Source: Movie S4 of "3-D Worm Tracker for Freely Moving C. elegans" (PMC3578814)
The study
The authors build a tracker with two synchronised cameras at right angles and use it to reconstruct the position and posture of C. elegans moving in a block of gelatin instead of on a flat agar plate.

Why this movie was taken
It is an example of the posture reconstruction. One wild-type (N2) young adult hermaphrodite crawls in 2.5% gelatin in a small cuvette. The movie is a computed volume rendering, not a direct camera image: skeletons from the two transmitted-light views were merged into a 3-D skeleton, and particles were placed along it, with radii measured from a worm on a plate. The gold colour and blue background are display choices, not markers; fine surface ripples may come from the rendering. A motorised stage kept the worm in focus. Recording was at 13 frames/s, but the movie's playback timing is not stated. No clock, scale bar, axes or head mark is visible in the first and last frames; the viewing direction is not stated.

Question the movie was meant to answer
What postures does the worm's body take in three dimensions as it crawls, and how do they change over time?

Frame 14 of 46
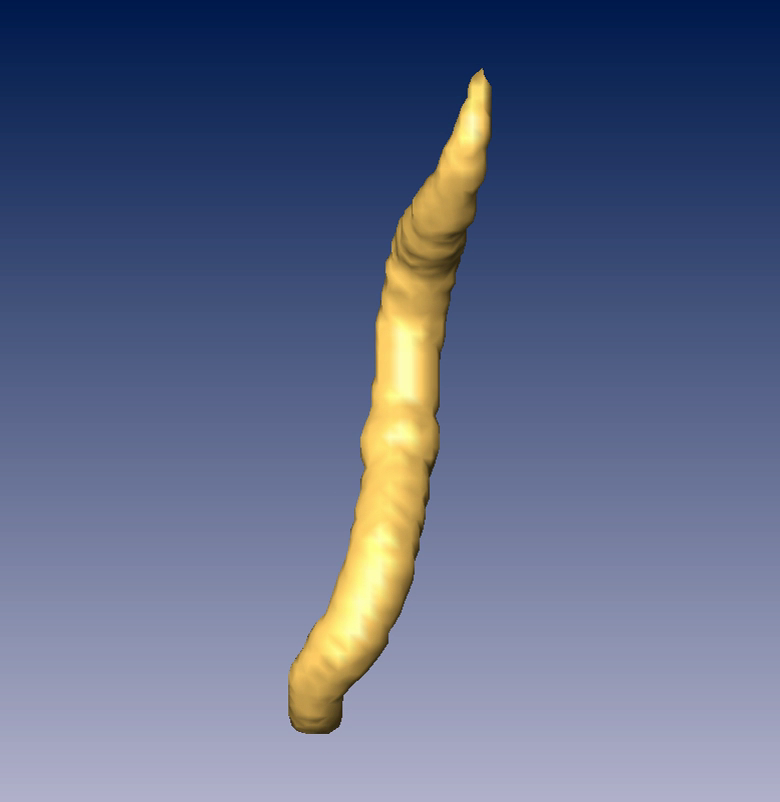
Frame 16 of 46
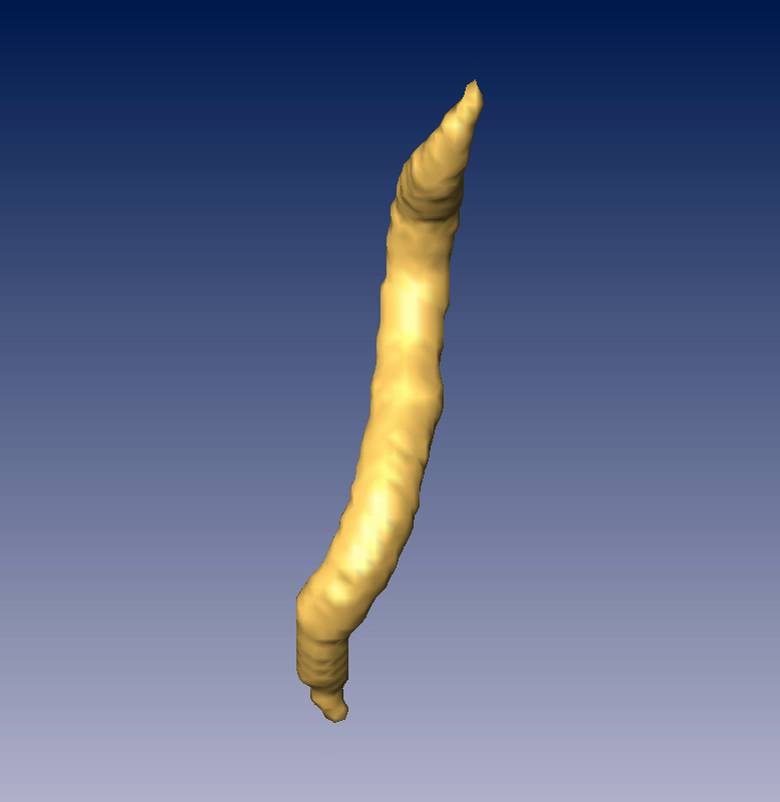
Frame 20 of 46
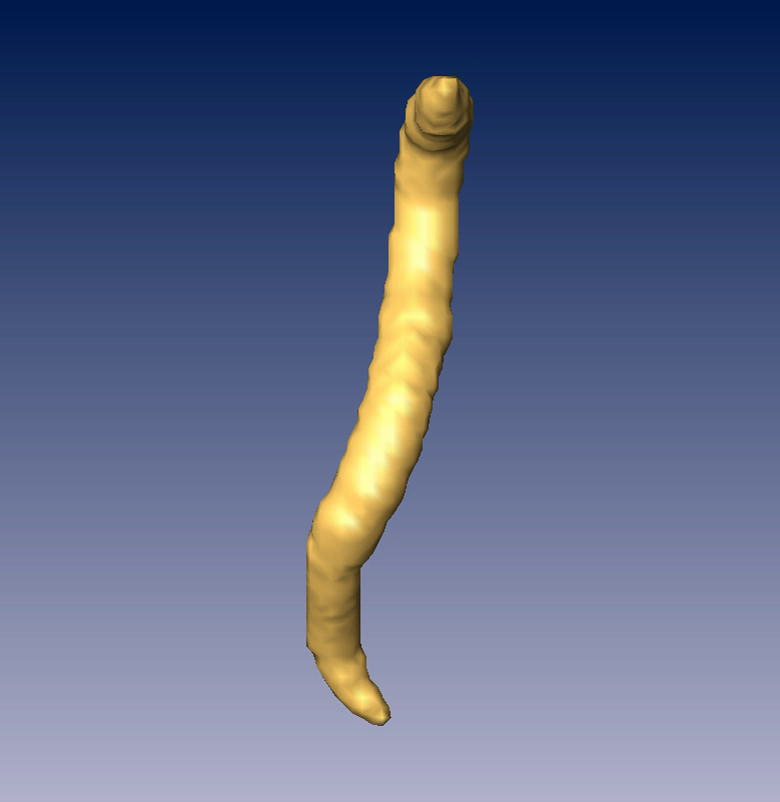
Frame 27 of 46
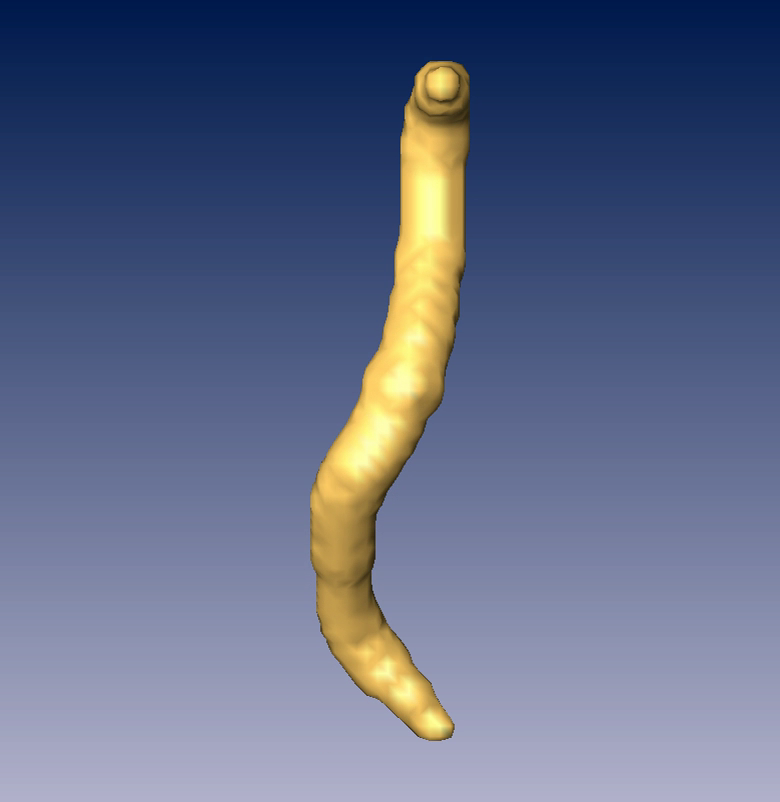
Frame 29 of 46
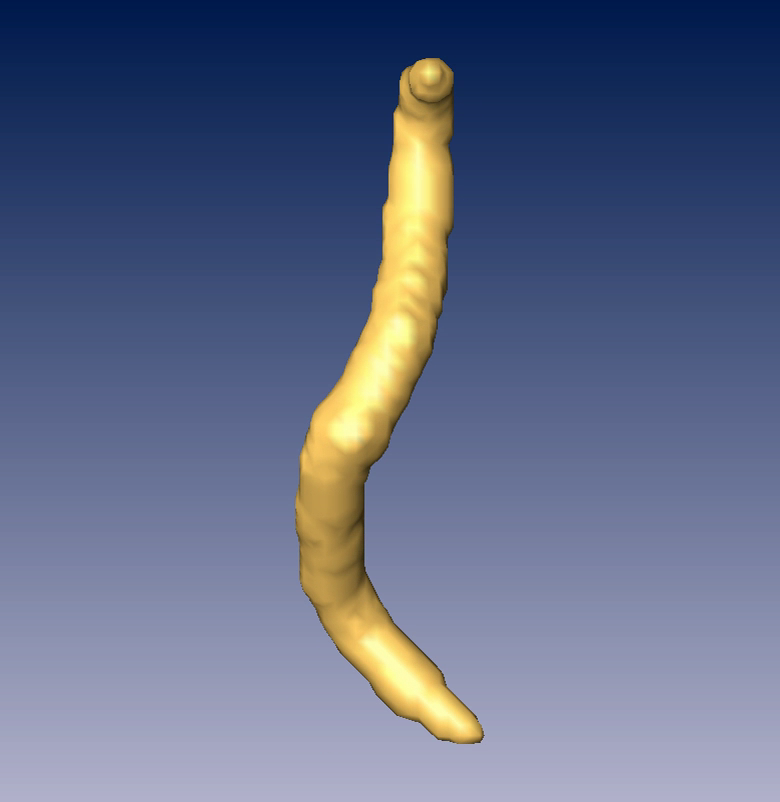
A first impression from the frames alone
Successive head swings take different 3-D paths: one through depth, the next nearly in the view plane. Frames: the head leans to one side by frame 7. Through frames 8-14 its tip is lost in a blunt, shaded end. At frames 15-17 a narrow tip emerges from beyond that end, and by frames 20-24 it leans to the opposite side. The return swing (frames 30, 33, 34, 38, 40, 42) keeps the tip in profile and the head mostly bright. Inference: the first switch carries the head through depth, probably away from the viewer because the neck hides the tip. The second stays close to the image plane. The head may therefore follow an arc or loop rather than a to-and-fro beat. Established: head muscles have finer quadrant control than body muscles. Alternating the path between half-cycles would be a way to reset the bending plane in a 3-D medium. Only one swing of each kind is visible, and a skeleton error at the tip could contribute.

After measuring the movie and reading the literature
Worm head bends change plane in a gel
As one worm crawls through a soft gel, its head first bends away from the viewer and then more across the view, because the plane of its bending turns, which the authors already show in their figures.

Two tests that the finding needs could not be run: the raw image pair behind this movie was not located, and only one other worm could be rebuilt in 3-D. One test came out against it: the return swing is not flat.

A worm crawling on agar bends in one plane; in gel it need not. The first reader saw one head swing pass through depth and the next stay nearly in view, and suggested alternating paths that reset the bending plane.

The first half is real, in one event. Between frames 7 and 20 the head leaves its left lean, turns blunt and dark as it points along the line of sight, and reappears leaning right. Head brightness falls from 156 to 92 while the whole worm barely changes. The return, frames 32 to 43, keeps a bright head.

The contrast is mostly viewpoint. Movie S4 is the worm of Fig. 4A. Its other panels show a worm already undulating along the line of sight: straight from the side, S-shaped in X-Z. A dark bend at mid-body in frame 1 reaches the tail by frames 20-28, as a body wave should. The head's trip through depth is the next bend of that wave. The plane then turns and stays inclined. By rough reading the return lies 32-35 degrees out of view, the first switch about 48; the difference is near my reading error.

The authors say so: the anterior bend leaves the plane at 1 s, and at 2 s almost all bends share another. Fig. 5C plots head bends changing axis in a representative worm.

I tested the path in Movie S1. Alternation fails as a rule: 12 of 19 consecutive swing pairs kept their axis within 45 degrees. The head's path was more open than the mid-body's (0.39 against 0.22), but over 15 windows of one worm with p=0.09 (0.026 against the tail, 0.064 against segment 3, uncorrected). Only 5 of 24 swings bowed clearly. Circling sense was 10 of 15 at the head but 13 of 15 just behind it, so it is not a head feature. Tip mismatch between views (-7 to +17 px) exceeds the noise in my planar control, so some of the openness at the head may be error.

The nearest other papers opened describe left-right head bends with body flips in swimming worms (PMC12593005) and exploratory 3-D head movement in agarose (PMC6040744). What remains is a weak hint about head-path shape in one worm. The cause, whether body roll or lateral head bending, is untested: no body-side mark is visible.

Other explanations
1. Alternating depth and flat paths each half-cycle: about 5%. For: one of each appears in this view. Against: the return has depth; in S1 12 of 19 pairs keep their axis within 45 deg, median change 17 deg.
2. Head habitually follows an open loop: about 15-20%, compatible with the main reading. For: in S1 the median minor/major axis of the head path is 0.39, against 0.22 mid-body, 0.25 tail, 0.10-0.12 for a planar noise control. Against: 15 windows, one worm; head vs mid p=0.09, head vs segment 3 p=0.064, head vs tail p=0.026, uncorrected; other rear segments reach 0.30-0.34; only 5 of 24 swings bow by more than 0.25 of their chord (median 0.18); reorientation also opens paths. Circling sense: 10 of 15 windows one way at the head, but 13 of 15 just behind it (segments 5-10), so whatever handedness there is belongs at least as much to the body as to the head.
3. Skeleton or matching error as the main cause: about 10%. For: mismatched end rows are discarded and bends in the plane of the cameras cannot be rebuilt. Against: the change is gradual, seen in three views, and travels down the body. The raw pair for this movie was not located, so the tip itself is unchecked.
4. Body roll plus dorsoventral bending, rather than lateral head bending: cannot be separated, as no body-side mark is visible.

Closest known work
PMC3578814 (opened; source) is the nearest: same worm and same plane change. Left over: only the shape of the head's path, which it does not discuss.
PMC12593005 (opened in part): N2 worms swimming in liquid mix left-right bends, prominent in the head, with dorsoventral bends and flip over after each; linked there to roll maneuvers. Same: off-plane head bends with a change of body side. Differs: liquid, 2-D scoring.
PMC6040744 (opened in part): 3-D skeletons in agarose, exploratory head movement during pauses, a non-planarity measure. Differs: no swing-by-swing path in the passages read.
Bilbao et al. 2018 PNAS (not opened; not returned by searches 21 and 26; known here only through PMC12593005): roll maneuvers in 3-D media.

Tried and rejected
Frame repeats as cause. Brightness and a visible tip in one view as proof of a flat return: rejected after reading the side views. Projected length as a measure of head foreshortening: rejected, both ends move in equally and the whole body contributes. First skeleton run gave no output; rewritten (29). Overlapping 2 s windows gave larger ratios (0.49 head, 0.28 mid; 35) and were replaced by 15 non-overlapping 1.5 s windows with tail and planar-noise controls (36). In S1, reconstructed length was stable (5-95%: 194-221 px; 361 of 378 unique frames kept, 33), but frames with overlapping body parts were not separately removed, and z mismatch at the head tip between views reached -7 to +17 px (5-95%), larger than the 2 px noise in the control. Searches 32 and 38 found nothing closer. Not run: head tangent from this movie's own paired views (not located); other worms in 3-D; muscle calcium imaging.

